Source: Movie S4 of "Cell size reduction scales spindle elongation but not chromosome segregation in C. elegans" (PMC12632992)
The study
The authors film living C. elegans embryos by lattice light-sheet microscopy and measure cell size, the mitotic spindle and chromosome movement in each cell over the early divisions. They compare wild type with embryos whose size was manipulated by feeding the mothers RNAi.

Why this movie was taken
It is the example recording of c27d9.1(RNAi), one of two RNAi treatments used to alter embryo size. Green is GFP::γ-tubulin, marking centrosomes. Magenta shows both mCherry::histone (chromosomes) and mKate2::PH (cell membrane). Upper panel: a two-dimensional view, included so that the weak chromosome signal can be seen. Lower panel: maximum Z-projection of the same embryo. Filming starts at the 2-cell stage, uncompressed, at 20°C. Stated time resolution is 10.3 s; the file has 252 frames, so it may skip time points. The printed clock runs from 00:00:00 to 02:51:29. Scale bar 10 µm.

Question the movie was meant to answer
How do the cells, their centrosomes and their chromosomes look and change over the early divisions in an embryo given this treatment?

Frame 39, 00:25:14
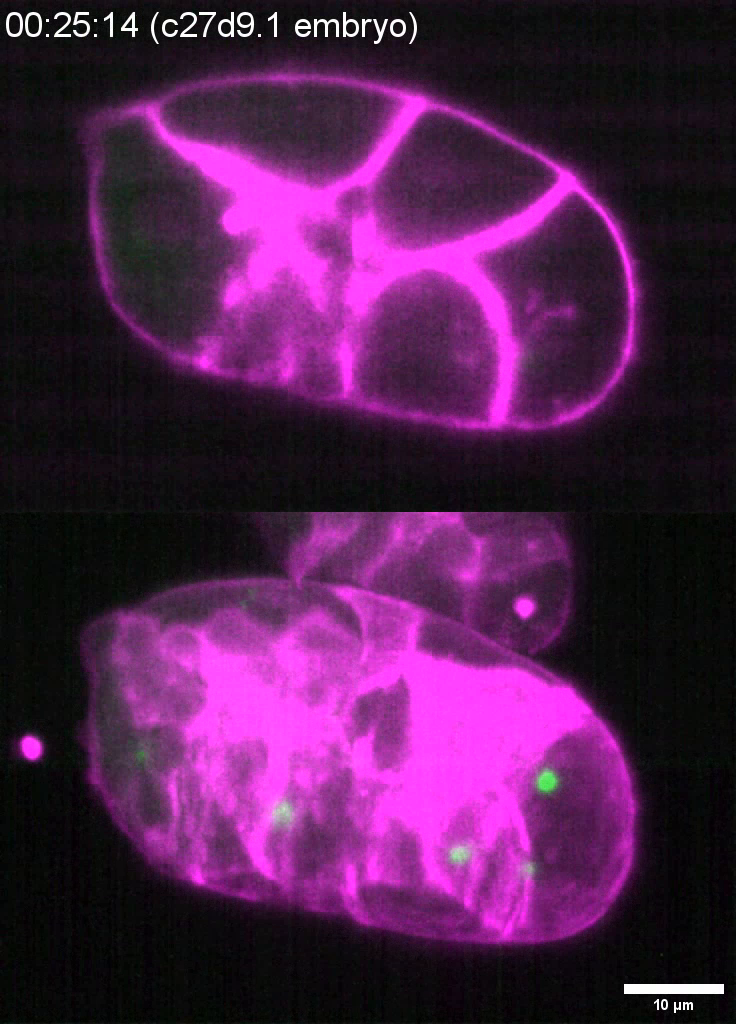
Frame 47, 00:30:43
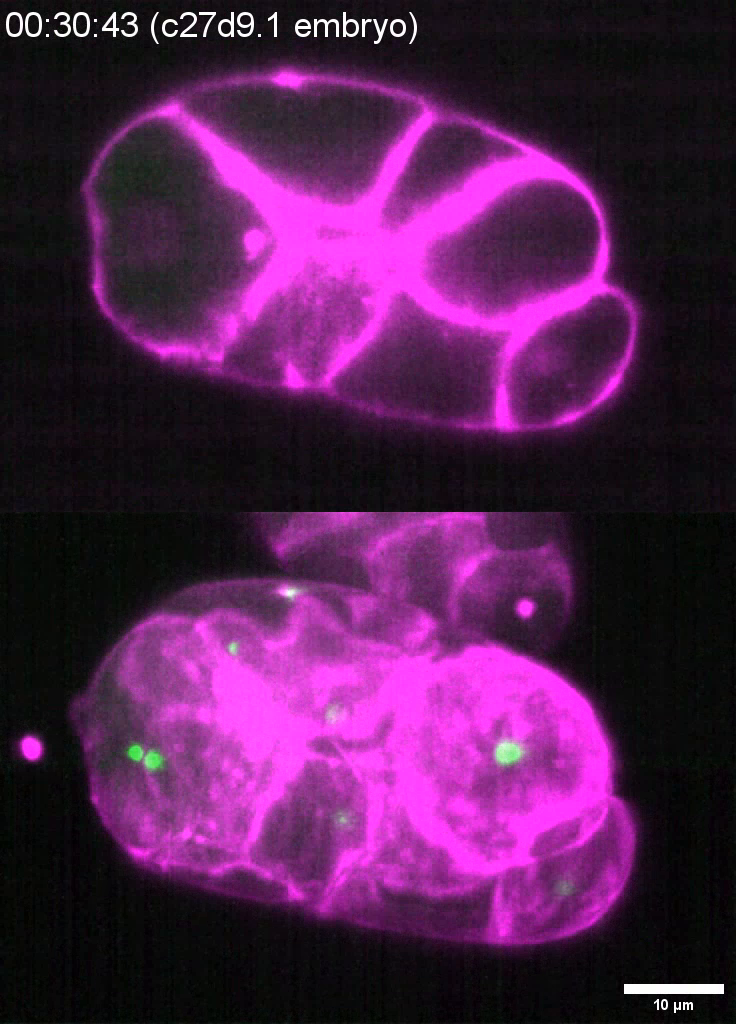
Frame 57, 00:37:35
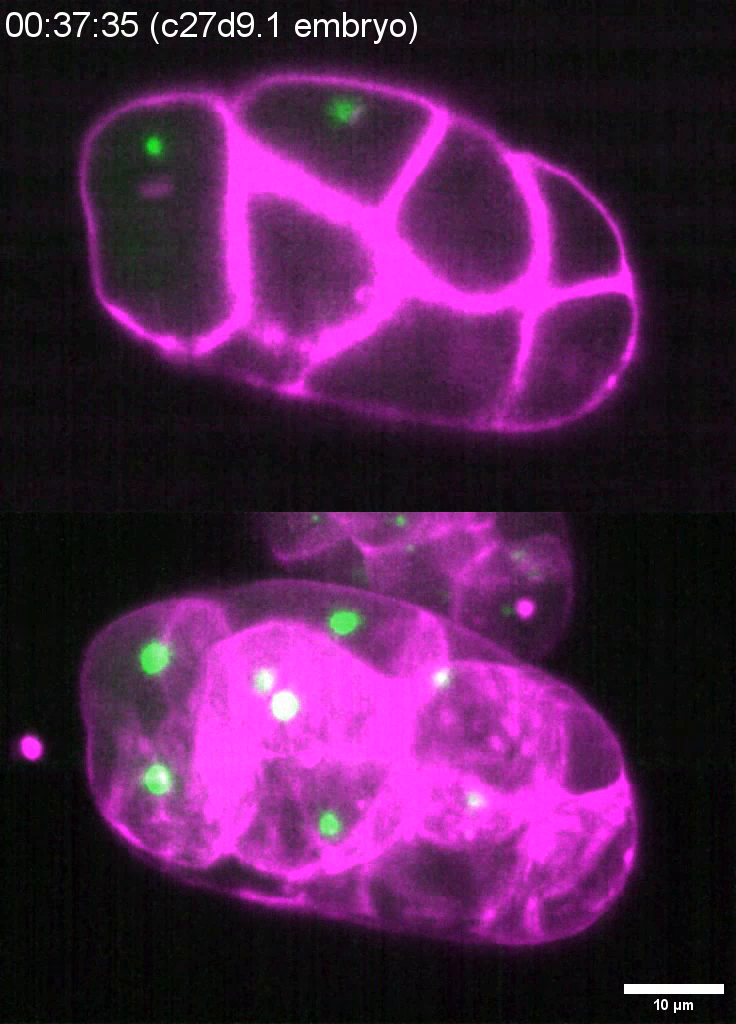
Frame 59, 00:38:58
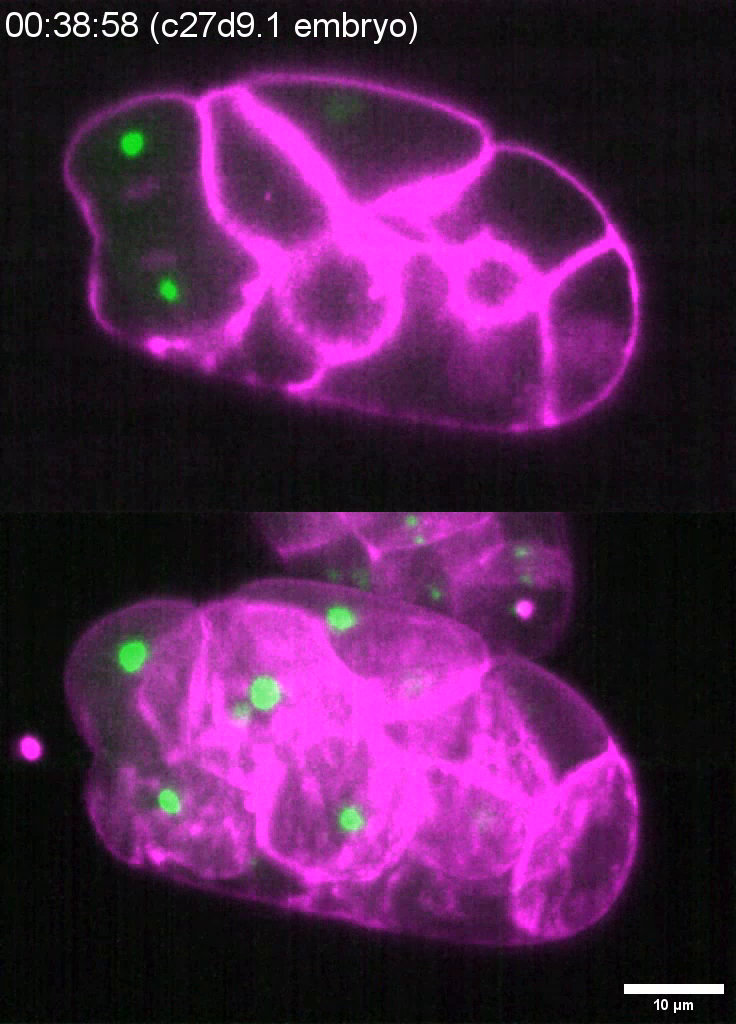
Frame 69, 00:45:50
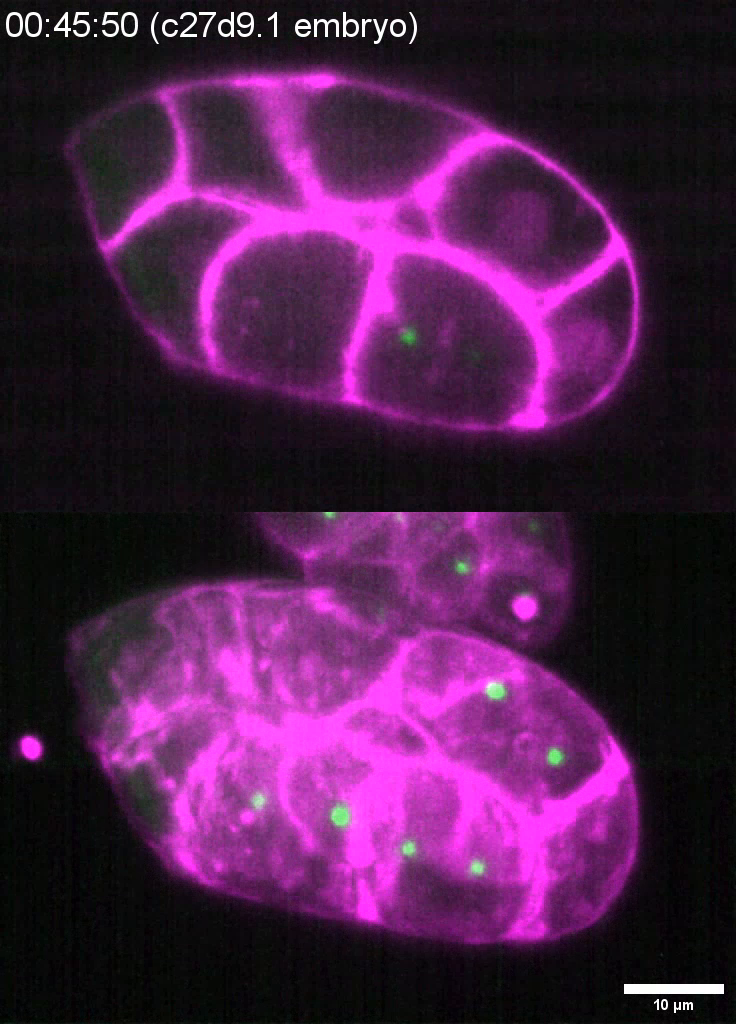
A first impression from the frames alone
Prophase centrosome spacing stays near 8-9 µm in cells of different size; spindle length separates by cell only after the poles draw in. Seen, from the measurements in the notes: poles flank the nucleus at about 9 µm in P2, E, C and P3 and about 8 µm in the anterior-ventral AB cell. Around chromosome condensation or plate formation they draw in to about 7 µm in E and C, 5.5 in the AB cell and 5 in P3, while P2 stays near 9. The late internal gut cell repeats this (8 to 5 µm). Inference: the first spacing may be set by the nucleus that the centrosomes sit on, and scaling with cell size may be imposed by an inward step after nuclear envelope breakdown. Size comparisons taken before or after this step would then give different answers. All distances are projected, so tilt could produce part of it.

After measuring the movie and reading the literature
Spindle poles draw inward before chromosomes separate
In all five cells followed in one early worm embryo the two spindle poles came about 2 to 4 micrometres closer in projection before spreading apart; the source paper's three-dimensional curves already show a smaller dip of this kind, and whether the dip helps match spindle length to cell size remains untested.

The test that the main inference needs, 3D prophase spacing against cell volume, cannot be run on these files. What follows is narrower.

Before a worm blastomere divides, its two centrosomes sit on opposite sides of the nucleus and then become spindle poles. The first reader proposed that this first spacing hardly depends on cell size and that a later inward step makes spindle length follow cell size.

The inward step is there. In 5 of 5 cells followed, projected pole distance falls before elongation: P2 10.4 to 8.6 µm, an anterior AB cell 9.2 to 7.1, E 9.4 to 6.6, C 8.9 to 6.8 and P3 9.4 to 5.0. Tilt could be largely set aside in only 1 of the 5. In E both poles stay partly in one slice while a nucleus gives way to a plate. Wild type shows the step in 3 of 3 four-cell-stage pairs. The ani-2 changes are within jitter, and 2-cell AB shows no sustained dip in either movie.

P2 was described as staying near 9 µm, but that reading began after its peak. The reader's contrast nevertheless partly survives my check: across four cells of slice area 78 to 226 µm², first spacing shows no clear trend, while the smallest cell, P3, has by far the shortest minimum. This depends on P3, on areas rather than volumes, and on projection.

The source's 3D averages in Fig. 2c and Fig. S1 already show a dip of about a micrometre in wild type and c27d9.1, and almost none in 4- to 8-cell ani-2 embryos. The passages I found do not comment on it. Fig. 4c and Fig. S7 begin at anaphase onset. Prophase is missing from the data because cells were cropped from ten frames before anaphase.

Eye-read exponents of pole distance against cell size speak against the inference in two conditions: 0.79 at -100 s and 0.75 at the minimum in c27d9.1, 0.74 and 0.68 in wild type. They speak for it in ani-2, 0.56 and 0.68. They start too late to settle true prophase.

Pole spacing exceeded nuclear width by about 2.5-3 µm in the three cells where width was usable. That fits poles sitting on the nucleus but does not show the nucleus sets the distance. A review already suggests it can, and calls the link to final length unclear (PMC8774166). The force behind the inward step is untested here.

This is most likely ordinary early mitosis, already plotted by the authors, with one open question that their full 3D stacks could answer.

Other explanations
Projection tilt makes the whole dip: about 5%; against, E is mostly in plane and the source's 3D means dip; for, 4 of 5 cells cannot be cleared, and the 3D mean dip (about 1 µm) is smaller than my projected 1.8-4.4 µm, so tilt or cell choice may enlarge it. || Inward step imposes size scaling on a nearly size-independent prophase spacing: about 17%; for, the 4-cell area comparison and ani-2 exponents; against, the c27d9.1 and wild-type exponents, dependence on P3, and P2's larger first spacing. || Effect specific to c27d9.1 RNAi: about 3%; wild type dips in 3 of 3 four-cell-stage pairs.

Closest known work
Nearest: PMC12632992 (opened, source) plots the pre-anaphase dip in 3D for all three size conditions; it starts at -100 s and does not name the dip. PMC13448692 (published version, opened by word search only): no discussion found. PMC8774166 (opened, review): centrosomes flank the nucleus before or during NEBD, nuclear diameter can potentially set initial spindle length, nuclear size is supposed to scale with cell size, and the link from initial to final length is unclear; it lacks these measurements. PMC10627822 (opened): dynein-dependent centrosome spacing in enucleated C. elegans embryos; no pre-anaphase shortening in the passages read. PMC10791920 (abstract only): prophase nucleus guides centrosome position in human cells. Left as new: only the untested possibility that true prophase spacing scales more weakly with cell size than metaphase length.

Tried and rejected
Automatic pairing of poles to frame 139 kept 9, 10 and 4 pairs with evident mispairings; its stage medians are not used. Slice area failed for E, and nuclear width for P2 and AB. An earlier claim that P3 is probably foreshortened is withdrawn to 'possible': its second pole is dimmer in the slice but not gone. AB descendants other than the anterior one overlap and were dropped. Eight searches found no open paper on dip size against cell size.

